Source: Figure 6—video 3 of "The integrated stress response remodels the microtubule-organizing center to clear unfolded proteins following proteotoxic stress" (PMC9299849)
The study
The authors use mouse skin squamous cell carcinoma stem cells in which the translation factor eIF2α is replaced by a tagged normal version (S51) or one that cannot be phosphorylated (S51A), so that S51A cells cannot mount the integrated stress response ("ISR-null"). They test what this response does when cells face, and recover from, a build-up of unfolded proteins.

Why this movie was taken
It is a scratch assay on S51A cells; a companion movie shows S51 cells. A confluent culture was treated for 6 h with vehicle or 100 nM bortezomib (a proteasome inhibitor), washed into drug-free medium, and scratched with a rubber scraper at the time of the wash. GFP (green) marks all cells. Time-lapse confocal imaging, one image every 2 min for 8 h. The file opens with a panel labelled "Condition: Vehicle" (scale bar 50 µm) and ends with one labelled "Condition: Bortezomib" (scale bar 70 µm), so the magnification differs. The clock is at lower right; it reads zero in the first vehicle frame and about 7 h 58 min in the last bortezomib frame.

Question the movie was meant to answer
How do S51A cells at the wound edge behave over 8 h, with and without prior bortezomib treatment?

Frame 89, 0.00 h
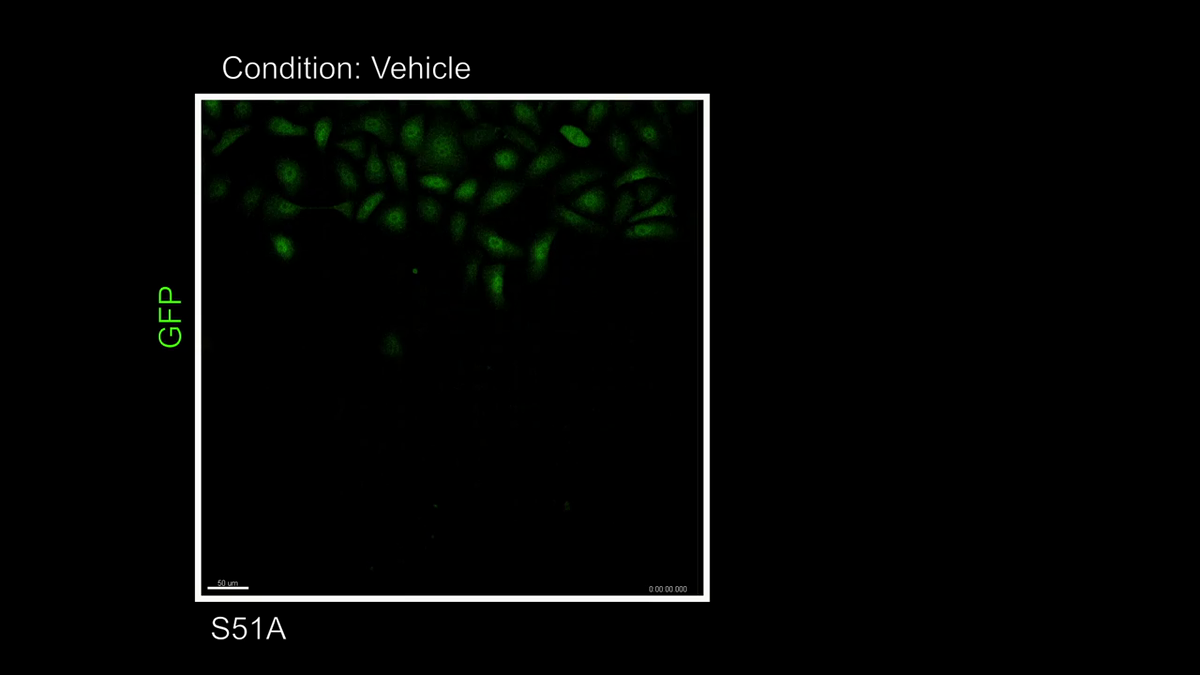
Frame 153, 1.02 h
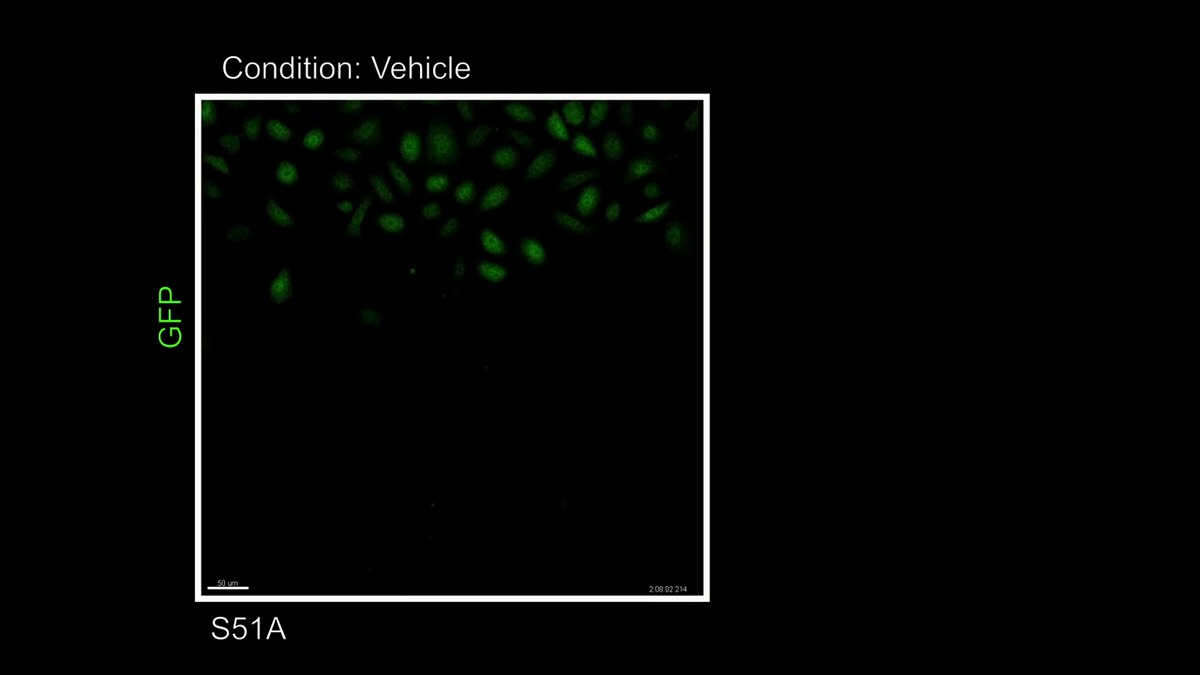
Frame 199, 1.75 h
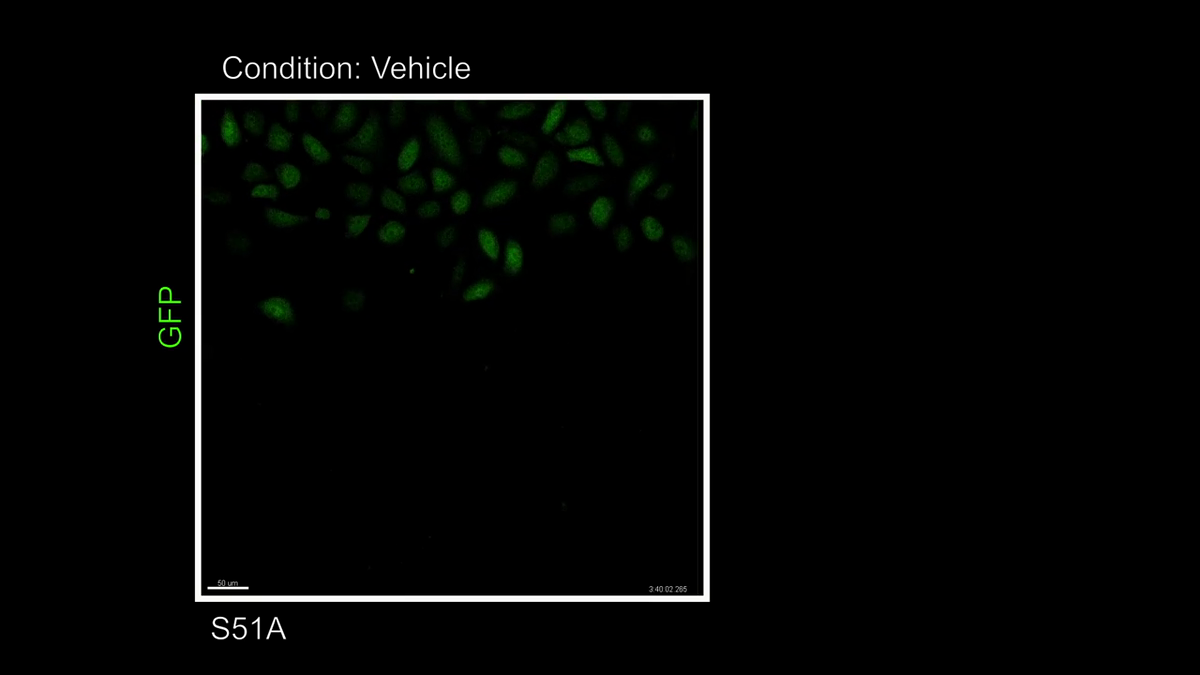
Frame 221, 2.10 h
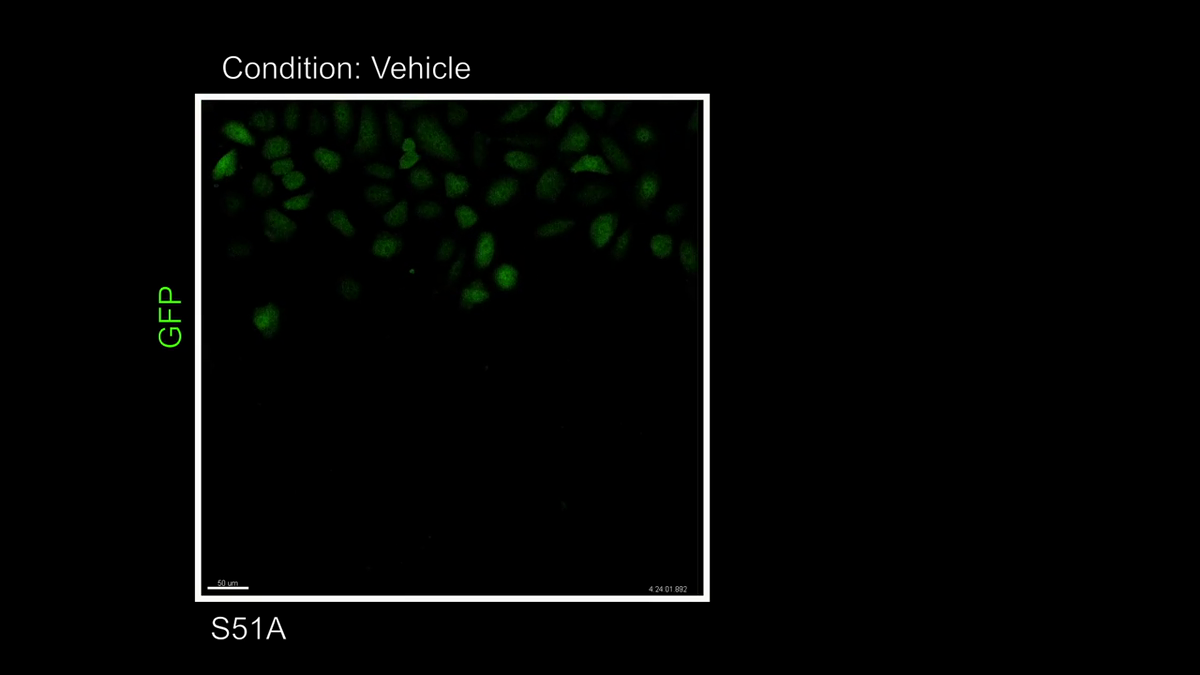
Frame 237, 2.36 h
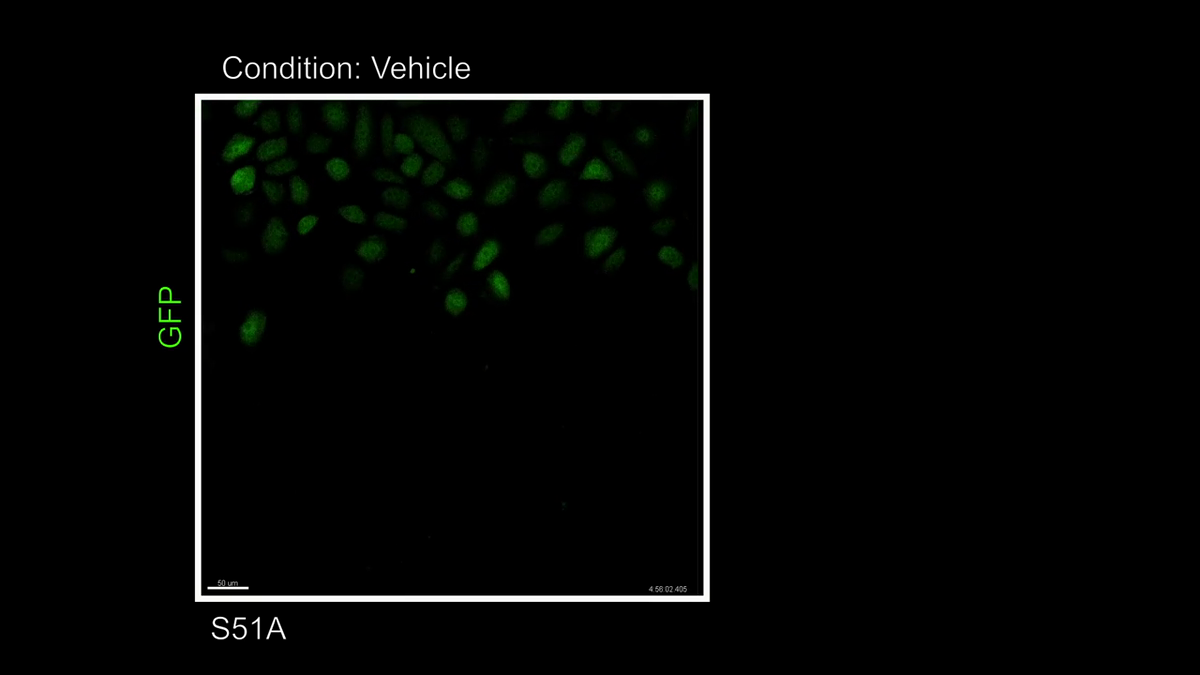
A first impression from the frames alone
A stray cell in the open wound crawls back to the sheet, is absorbed into it, and then appears to be the dim cell that divides near 7 h. Seen: the isolated dim cell starts in open wound and moves steadily toward the sheet for about 5 h, some 80-90 µm (about 0.3 µm/min), opposite to the sheet's advance. A fixed bright speck nearby does not move over that time, so stage drift is unlikely. It stops once neighbours surround it, and its position leads continuously to the smooth dim disc that rounds by about 6 h 44 min and divides near 7 h 4 min. The notes do not link these two cells. Inference: an isolated carcinoma stem cell may sense the sheet through a secreted cue, matrix left by scraped cells, or substrate deformation. Rejoining before division could be chance or contact-dependent.

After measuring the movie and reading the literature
Stray cell rejoins the sheet, then divides
In a scratched layer of skin cancer cells, the one cell left alone in the gap crawled about 95 micrometres over five hours, mostly towards the layer, met it and divided there about two hours later, but one cell cannot show that it sensed the layer rather than kept going in a lucky direction.

What this movie cannot settle comes first: one stranded cell (1 of 1, one panel) cannot show guidance, and no stranded cells exist elsewhere in the opened movies to repeat it.

The dim cell starts alone in the scratched gap of the S51A vehicle culture, 109 um from the nearest visible cell once a bright speck is left out (my earlier 77 um was to that speck). It changes shape, crawls and later divides. Tracking follows it unbroken to frame 294, and 3-frame steps show the same cell rounding near 6.6-6.8 h and splitting by about 7.1 h. The first reader's suspicion that the stray cell and the dividing disc are one is correct.

In five hours it moved 95 um net, 83 um toward the sheet, at 0.32 um/min. A fixed speck rules out drift. The gap fell to 14 um by 5 h. It then slowed for an hour but moved another 15.9 um sheetward from 6.0 to 6.8 h, so this is slowing, not a clean arrest. Other cells mostly moved outward or stayed: of 41 five-hour windows the median was 30 um outward, and the next most sheetward cell moved 22 um.

Did it sense the sheet? Its mean heading was clearly sheetward (cosine 0.76), which favours guidance. Yet it ran nearly along the edge between 1.5 and 2.5 h, pointed only weakly at its nearest neighbour, and did not steadily speed up. An equally persistent path in a random direction comes as far back in 15-17% of cases, which neither supports nor excludes guidance.

Of 12 live cells that became clearly isolated at an edge later (4 S51A vehicle, 1 S51A bortezomib, 4 S51 vehicle, 3 S51 bortezomib), none moved back sheetward; they went outward or, in S51A bortezomib, sideways. They had left the edge already facing outward, so they are a weak control. One S51 bortezomib cell crossed the gap sideways and joined another part of the sheet: rejoining needs no return to the nearest edge.

Division after rejoining is unremarkable: never-stray cells divide in the same panel, many after 5 h.

The paper measures scratch closure only. Figure 6C shows the cell 'before' without comment; Figure 6 supplement 1 shows fixed-cell shape. The nearest opened paper shows cancer clusters converging in 3D gels.

Verdict: a real, well-tracked single event, best read as persistent crawling in a chance direction; guidance remains possible, about 15%.

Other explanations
(1) Attractant from the sheet (co-attraction): about 12%. For: sheetward heading and falling gap. Against: no steady speed-up, and 0 of 12 cells isolated later turned back, although those left an edge already polarised outward, so they are a weak control. (2) Matrix left by scraped cells: about 12%. For: the area was confluent before scraping (Methods). Untested: no matrix label. (3) Substrate deformation: under 3%; plastic-bottom slide. (4) Unseen thin bridge or very dim neighbour: about 5%; none in stretched images, but compression could hide one and GFP fills cytoplasm unevenly. (5) Drift or loose floating cell: excluded by the fixed speck, shape changes and mitosis. (6) Two different cells: excluded by the continuous track to frame 294 and 3-frame steps after it. (7) Contact-triggered division, separate from direction: about 5%, not testable from one cell.

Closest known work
Nearest opened: PMC10483614 (passages): cancer cell clusters in 3D gels move toward each other over a distance, tested against random motion. Same: carcinoma cells closing a gap. Differs: clusters in 3D, days, many events, controls. Left as new here: one single carcinoma cell on a flat scraped surface, followed back to the sheet and through division; no mechanism. PMC4152153 (passages): neural crest model with co-attraction (C3a) against contact inhibition; differs in cell type and known ligand. PMC2711623 (passages): cells sense neighbours through fibrin gel deformation; needs a soft fibrous gel. PMC5573213 (opened; keyword search for rejoining returned no match). PMC7723264 (not opened, abstract opening only): independently migrating keratinocytes in mouse scratch wounds. PMC3341393 (not opened, abstract opening only): laminin-332 deposits of keratinocytes; a lead for the residue idea.

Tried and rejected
My first gap values (77 um at 0 h) were wrong: the nearest object was the bright speck. Remeasured without small objects in a check. A claim of near arrest at contact was narrowed, because the cell moved 15.9 um further sheetward from 6.0 to 6.8 h. Stage drift (rejected). Identity swap (rejected). Row-coverage front measure failed on the picture border, not used. Unfiltered tracker counted border noise; replaced by a check. Loose isolation cut-off of 45 um picked up cells inside sparse sheet; replaced by 65 um for at least 15 frames with edge cells only; from its lists I left out this cell, three static bodies in the S51A bortezomib gap (four tracks: 3, 34, 81, 101) and one cell with cells below it (track 70 in S51A bortezomib). Divisions were judged by eye, not counted. The other three movies were not opened: titles describe microtubules and focal adhesions, no scratch.

